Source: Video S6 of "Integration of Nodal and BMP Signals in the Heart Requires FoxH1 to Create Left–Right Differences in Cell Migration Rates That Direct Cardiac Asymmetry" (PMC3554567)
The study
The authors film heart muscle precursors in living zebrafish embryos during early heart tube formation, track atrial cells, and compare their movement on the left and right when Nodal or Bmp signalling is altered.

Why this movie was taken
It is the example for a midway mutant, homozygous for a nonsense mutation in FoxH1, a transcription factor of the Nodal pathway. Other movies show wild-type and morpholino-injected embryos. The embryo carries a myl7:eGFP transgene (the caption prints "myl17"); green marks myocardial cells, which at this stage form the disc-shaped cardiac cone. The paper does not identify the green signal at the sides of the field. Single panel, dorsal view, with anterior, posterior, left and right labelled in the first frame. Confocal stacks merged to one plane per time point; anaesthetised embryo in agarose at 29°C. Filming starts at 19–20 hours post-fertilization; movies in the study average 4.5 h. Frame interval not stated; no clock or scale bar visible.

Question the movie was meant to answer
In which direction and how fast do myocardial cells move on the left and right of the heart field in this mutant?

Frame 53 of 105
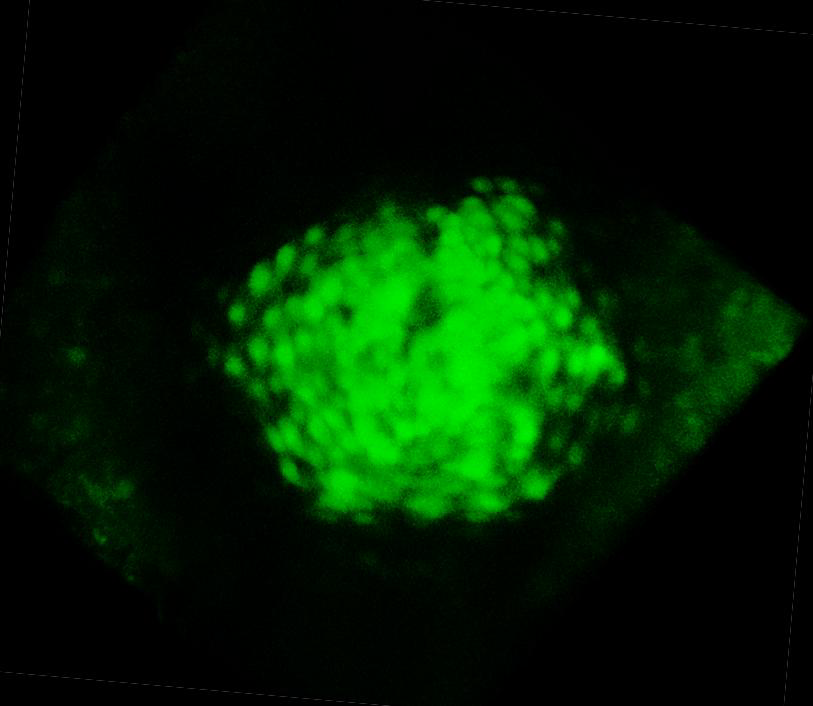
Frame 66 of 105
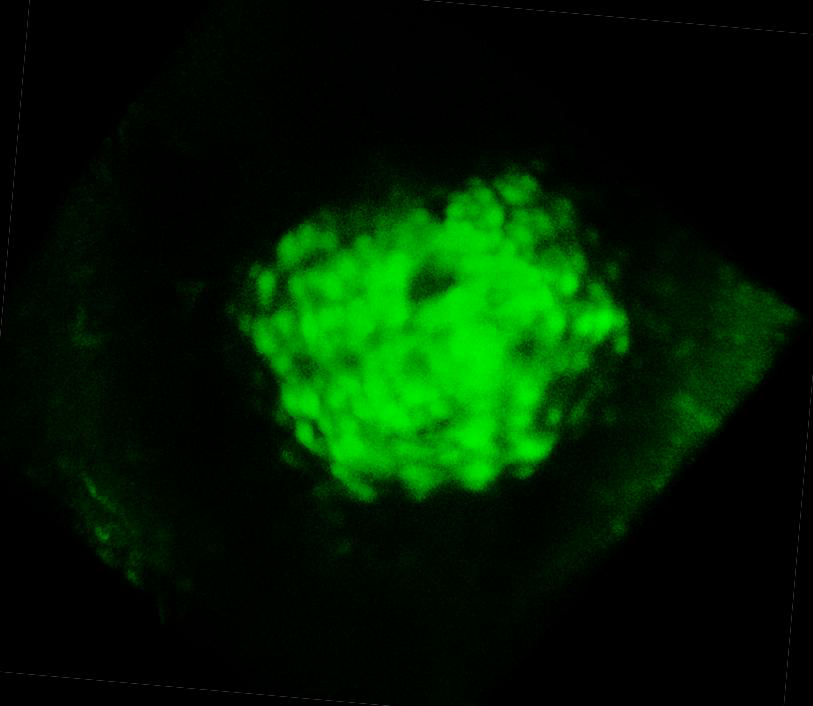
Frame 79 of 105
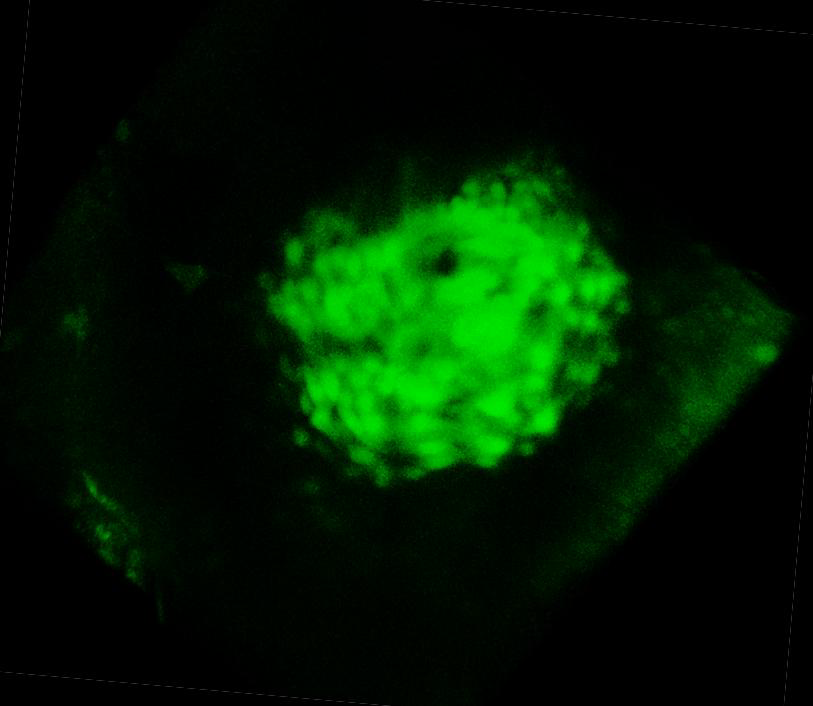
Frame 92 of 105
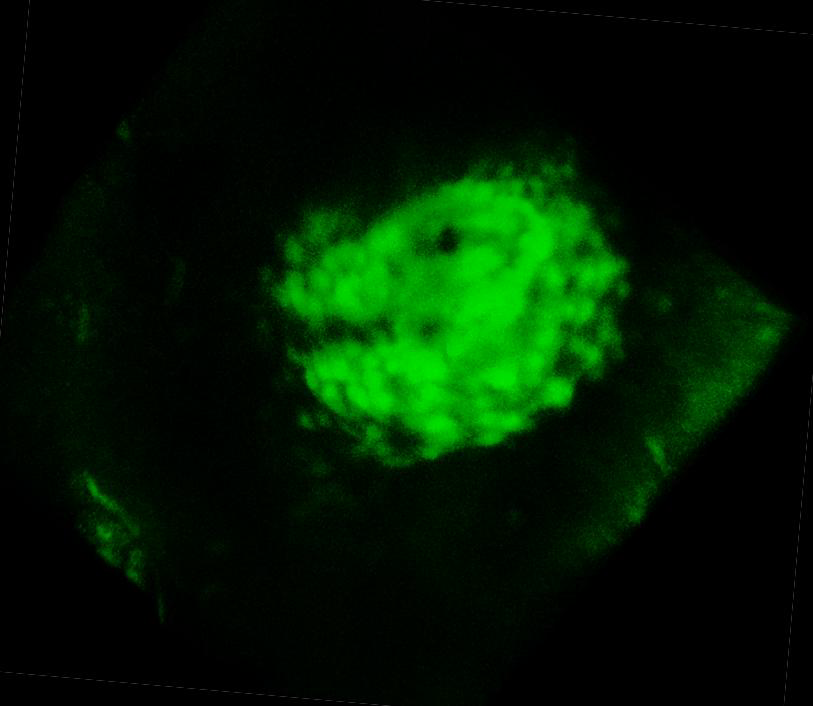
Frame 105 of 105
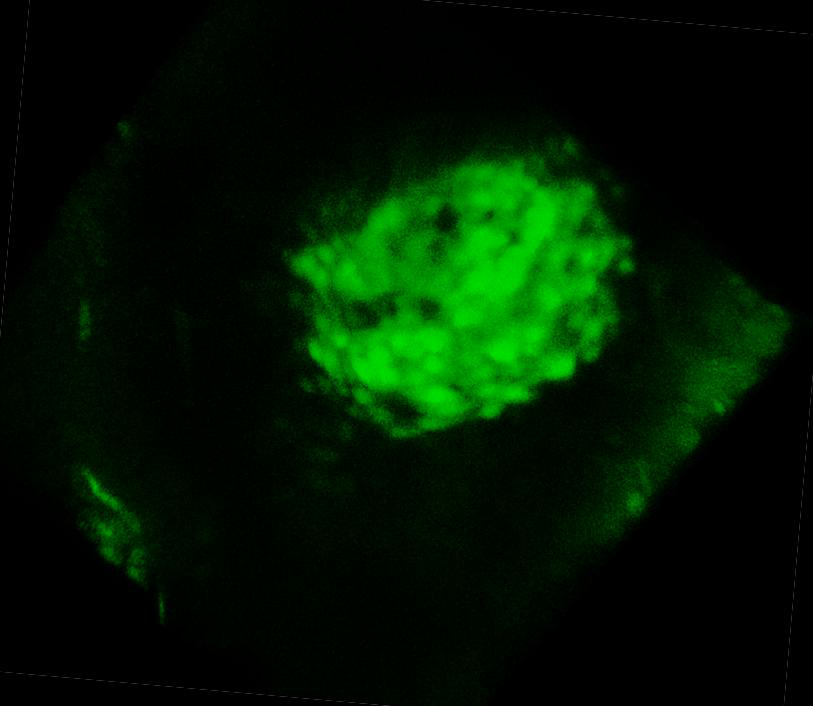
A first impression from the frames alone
A left crease splits the sheet into anterior and posterior lobes, then is bridged at its outer end. Seen: thin spots inside the left margin join into a transverse crease by about frames 75-84. It deepens and reaches toward an inner gap by frames 87-99. By frames 102-105 faint, strand-like reporter-positive material spans its mouth and leaves enclosed gaps. No comparable cleft cuts through the right margin. Inference: posterior cells advance into slower anterior-left cells and buckle the epithelium, or left myocardium folds under along this line. The bridging suggests rim cells stay connected or reconnect. In wild-type embryos involution is described on the right, so a left fold would be notable.

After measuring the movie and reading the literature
Left-side notch in a mutant fish heart disc
In one FoxH1-mutant zebrafish embryo (1 of 1 filmed mutants available, and none of 5 other embryos) the flat disc of future heart cells develops a dark notch on its left side; whether this is a fold, a gap or a loss of focus cannot be told from flattened images.

The test that would decide this, an optical section across the crease, cannot be run: each time point was merged to one plane. One test that could be run went against the mirror reading: three of six movies drift right, and only 1 of 3 has a left cleft.

What is seen, in one embryo: between frames 62 and 98 a transverse dark band forms in the left half of the midway cone. Between tracked flanks its relative depth rises from 0.29 to 0.74, while the matching place on the right stays at or below 0.23. It begins as gaps between rim cells visible at frames 54-63, stops short of the lumen and keeps a little signal: 39 grey levels against flanks of 173 at frame 98. "Splits the sheet" is too strong. The right is not clean: a fixed right band dipped 0.44 and 0.34 at frames 54 and 60, and a right-posterior dim patch persists, without cutting inward as a line.

The late "bridge" is real as brightness: the outer crease minimum rises from 37-38 (frames 96-98) to 70 (105), while an inner position stays at 45-49. Faint cells lie outside the mouth from frame 84, so rim cells being drawn in is the simpler reading.

The band travels with the heart (41 px over frames 72-102; cone 35, lateral tissue 3 and 15), which argues against a fixed shadow. Anterior-left blur leaves a depth effect possible.

Buckling is half right in timing. Left flank spacing shortens from 99 to 84 px at frames 54-62, left only, but widens to 97 while the crease deepens; later both sides shorten and only the left is creased.

Involution on the left is my first choice at about 35%, narrowly. This cone drifts right and turns 4.4 degrees counter-clockwise; wild type goes left and turns 11.9 degrees clockwise, with a dim notch on its right. Its left edge moves inward. The right primordium is known to involute in wild type. Against: spaw morphant S3 and S4 drift right uncleft, the shapes mirror only loosely, and the paper places involution in posterior cells.

The paper does not describe the crease in what I read; Figs 1-3 do not show it. The nearest opened paper, PMC9492702, concerns wild-type right involution.

Verdict: a real, tissue-linked feature in 1 of 1 midway movies and 0 of 5 others, with dark gaps elsewhere in all five. Fold, gap or depth is undecided, and nothing here extends to midway mutants as a group.

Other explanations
1. A gap opening between loosely packed rim cells, with separation of surface cells (30%). For: starts as cell-sized spots; flank spacing rises from 84 px (frame 62) to 97 (78-82) while the dip deepens; gaps of other positions in 5 of 5 movies. Against: residual signal in the band; it becomes long and straight.
2. Buckling from posterior cells advancing into slower anterior-left cells (15%). For: left spacing shortens from 99 (frame 54) to 84 (62) just before the crease, while the right goes from 93 to 97; it shortens again from 97 (82) to 83 (102). Against: spacing widens during the main deepening (62-82), and the right also shortens late, 101 (66) to 84 (102), without a crease. Three patches per flank, one embryo, projections.
3. Depth, focus or shadow effect (20%). For: the anterior-left becomes blurred with streaks, and superficial lateral cells give way to other structures between frames 54 and 66. Against: the band travels with the tissue. The test, the z-stack, is not available.

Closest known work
Nearest, PMC9492702 (passages opened): in wild type the disc rotates clockwise while the right primordium involutes ventrally and becomes hidden; loss of Spaw gives almost no rotation and midline tubes. Same: one-sided loss of cells from view during tube formation. Different: right side, Nodal intact; the passages read describe no left cleft or foxh1 mutant. Left as new: a left transverse dark cleft in one foxH1 mutant embryo, cause unknown.
PMC8230053 (passages opened): review; involute on the right of the disc, 30-36 degrees rotation, citing Rohr et al. 2008. Same process, opposite side.
PMC3554567 (source, opened): left/right speeds and jogging laterality in midway, not tissue shape.
PMC10560569 (passages opened): wnt9 cone defects; the passages returned did not describe a left crease.
PMC3102743 (abstract opening only): the midway allele.
Rohr et al. 2008 was not opened; it did not come up in the searches.

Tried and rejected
Convex-hull gap area did not isolate the crease: left gap 5-8%, right 3-9% in the main movie, similar values elsewhere; not used. A dark-valley detector was non-specific, marking rim gaps in all six movies, including left-margin spaces in WT; so absence of the cleft elsewhere rests on viewing, not on a count. A first segmentation script returned nothing. Stationary shadow rejected because the band moves with the cone. Simple steady compression rejected because flank spacing rises during the main deepening. True re-bridging not supported. "Cleft follows rightward drift" failed in 2 of 3 right-drifting movies.

